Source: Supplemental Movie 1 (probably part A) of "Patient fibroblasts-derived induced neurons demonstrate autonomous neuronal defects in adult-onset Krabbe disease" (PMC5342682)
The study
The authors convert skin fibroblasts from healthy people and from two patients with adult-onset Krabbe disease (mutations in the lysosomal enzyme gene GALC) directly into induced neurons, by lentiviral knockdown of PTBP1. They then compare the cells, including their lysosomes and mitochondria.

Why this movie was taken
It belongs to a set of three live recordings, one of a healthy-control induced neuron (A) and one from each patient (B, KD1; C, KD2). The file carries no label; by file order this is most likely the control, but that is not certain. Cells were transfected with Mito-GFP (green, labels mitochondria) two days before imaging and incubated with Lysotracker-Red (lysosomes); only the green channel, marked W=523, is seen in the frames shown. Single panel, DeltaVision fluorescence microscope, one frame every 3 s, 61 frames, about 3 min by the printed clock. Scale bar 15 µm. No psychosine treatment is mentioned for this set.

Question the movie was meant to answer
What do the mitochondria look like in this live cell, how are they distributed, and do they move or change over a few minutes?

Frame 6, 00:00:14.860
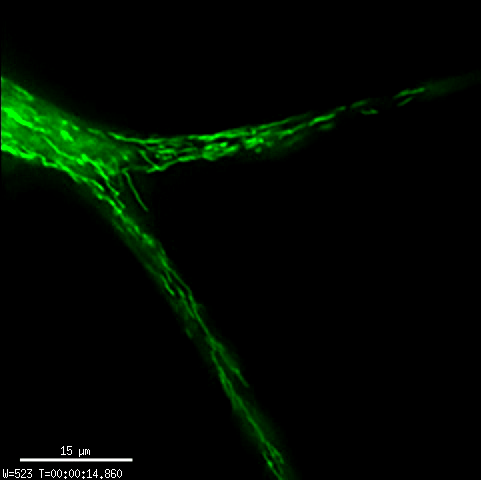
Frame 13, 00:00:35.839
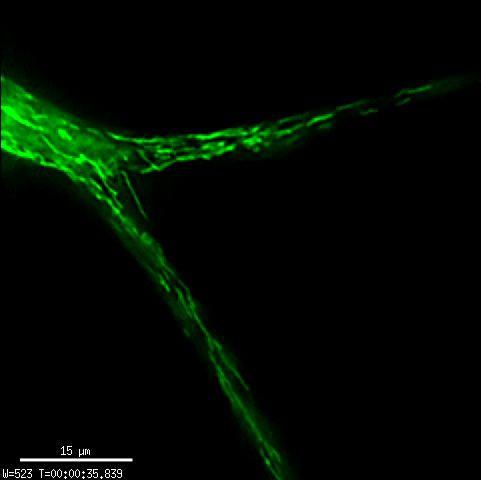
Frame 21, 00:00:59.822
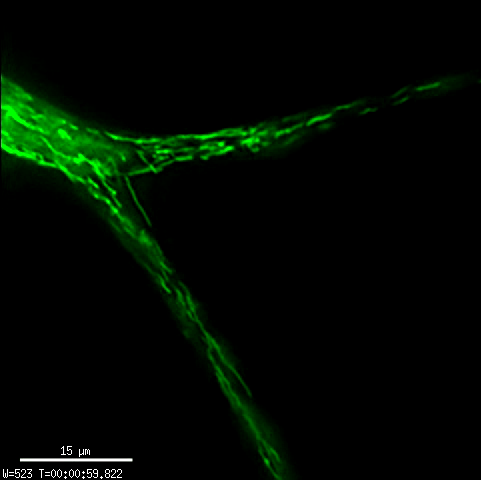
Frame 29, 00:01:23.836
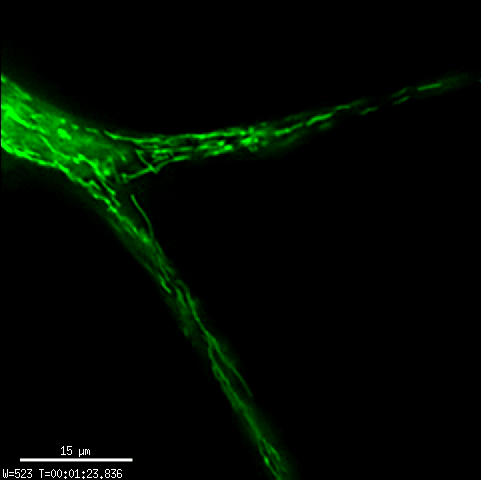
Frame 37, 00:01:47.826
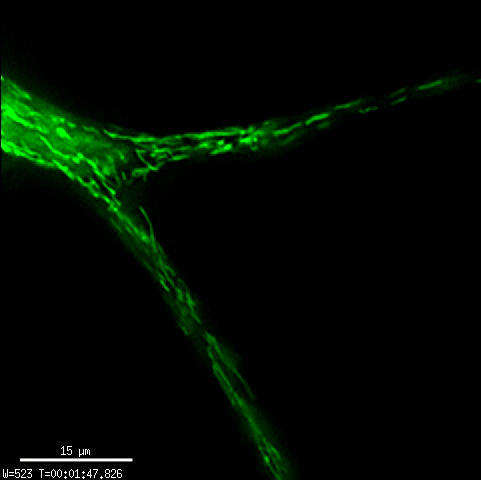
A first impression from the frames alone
Two mitochondria touch at the fork, then separate, and both ends draw back as if a shared tether under tension had released. Seen: a thin, dim extension advances soma-ward from about frame 16 and lies against the lone tubule's inner end until about frame 26. By frame 28 they have parted. The extension shortens and ends in a small knob. The lone tubule's rear moves outward faster than its front, so the tubule shortens and bows. Inference: a rear that moves faster than the front, together with recoil on the partner's side, fits release of stored elastic tension better than simple towing by a motor at the leading tip. A mitochondrion-to-mitochondrion link could therefore be holding back transport. A fission of a brief fusion, a shared ER or microtubule tether, or coincidental motor reversals are alternatives.

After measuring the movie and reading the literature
A mitochondrion seems to shed its tip
In one event in one converted human neuron, a thread-like mitochondrion touching a neighbour at a branch point appears to split about one micrometre from its own tip and move off, which looks like ordinary mitochondrial division rather than the snapping of a shared elastic link.

This rests on one event in one neuron, probably the healthy control. Whether membranes truly divided or fused, and whether the partners met in depth, cannot be tested with one matrix label in one plane.

At the fork between two processes, a lone mitochondrial tubule lies with its inner end near a thin extension from the neighbouring process. The first reader saw them touch, part and both draw back, and proposed a shared tether released under tension. The touching and parting are real; the paired recoil is not.

Enlarged frames show where the gap opens. In frame 26 the tubule runs unbroken up to the extension. In frame 27 a neck appears within the tubule, about 1.1 µm short of its inner end: intensity falls from 98 to 44, then to background in frame 28. A short piece stays at the contact. The tubule loses about 1.4 µm in one frame, which matches piece plus neck. Fission near the tubule's tip is the simplest reading, at about 65%.

One measurement went against it. The knob at the contact brightens after the split, and in frames 31-33 loses about 2,100 units while the extension gains about 2,900. So the knob is a mixture of severed tip and extension, or the extension's tip curled up, and the later identity of the remaining rod is uncertain.

The extension withdraws at frame 32-33, about 18 s after the tubule, which meets the first reader's own refutation condition. Nor was the tubule taut: it was more bowed in frame 26 than in frame 18. Its rear moved at 0.21 then about 0.13 µm/s. Constant speed fits frames 27-33 best; longer windows are level or favour exponential decay. A sub-second recoil would be missed at 3 s. The paper's control mean is about 0.53 µm/s, so motors suffice.

Before the split the tubule lengthened from about 5.5 to 7 µm with its inner end held at the fork. Stored stretch may therefore have favoured division; this is inference. Another thin tubule in this cell broke with little retraction.

The paper's red channel shows no lysosome signal at the neck, and nearby vesicles are uninformative because about half of the tubule is equally close to one. The two patient cells gave no clear counterpart, 0 of 2, on a coarse look.

The passages I read, Figure 6 and the supplement do not mention this event. Tail-autotomy fission (PMC10998583) and kiss-and-run (PMC3359327) already cover its kind. What remains is one example in an induced neuron.

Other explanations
Rivals 2 and 3 can be true together with the best explanation, so the percentages do not sum to 100.
1. Shared tether under tension, both ends recoil (first reader). For: rear outruns front; tubule shortens; it had lengthened beforehand. Against: withdrawals 18 s apart; gap inside one partner; tubule bowed, not taut. No robust exponential: AICc favours constant speed for frames 27-33 (-14.0 v -4.0), is level for 27-35 (-25.3 v -24.2), and favours exponential for 27-37, which includes the frame-36 pause (-26.9 v -17.9). A sub-second recoil would be missed at 3 s. About 5%.
2. Kiss-and-run: brief fusion with the extension, then fission nearby. For: contact, split, and later transfer of knob signal to the extension. Untested: content mixing; one colour only. About 20%.
3. Stretch-driven fission of an anchored tubule. For: about 25-30% lengthening. Against: bowing before the split. About 20% as a contributing cause.
4. No fission: overlapping mitochondria, the knob being the curled extension tip. For: the intensity changes of a check and the joined look in frames 28-32. Against: the neck at frame 27, the length budget, and a rod left after the extension withdraws. About 20%.
5. Lysosome-marked fission. For: faint red vesicle about 0.8-1.0 µm away from frame 25. Against: background at the neck; 49-55% of the tubule's whole path is equally near (within 8 px) to red signal in frames 25-27, so proximity is not informative; no channel registration. About 5%.
6. Artefact of drift, focus or splicing: drift <0.6 px, local change. About 5%; local focus change cannot be excluded.

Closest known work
Nearest opened: PMC10998583 (opened in part), tail-autotomy fission: a thin tubule protrudes and disconnects, 6-14% of natural fissions, driven by tensile force. Same: asymmetric loss of a thin tubule piece, pulling as possible cause. Different: here the parent is itself a thin even tubule, and no force was tested.
PMC3359327 (opened in part): fusion followed by fission ('kiss and run') in HeLa and MEF cells imaged every 15 s. Same: contact then split within tens of seconds. Different: cell type; fusion not shown here.
PMC9626967 (review, opened in part): frequent transient fusion; returned passages do not describe recoil.
Abstracts only: PMC5679753 (mechanical force triggers fission); PMC8429648 (lysosomes at division sites); PMC13486221 (peripheral fission in prion disease models); PMC7985376 (mitochondria-lysosome contacts in human neurons).
Left as new: only this single example in a PTBP1-knockdown induced neuron, with a possible hand-over of tip material to a neighbour.

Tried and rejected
Exponential fit of the rear end: outcome depends on the window. Automatic front tracking: fails after about frame 28, when the tip merges with the shaft. My first claim that the knob is simply the unchanged stub: the intensity budget went against it and it is narrowed. Lysosome at the neck: none within 4 px, and nearness is common along the tubule. Channel registration by exclusion correlation: too weak, maximum 0.055. Second case in the same cell: a thin shaft tubule breaks at about frames 34-38 with little retraction by eye. KD1 and KD2: no clear counterpart, weak test on every fourth frame.

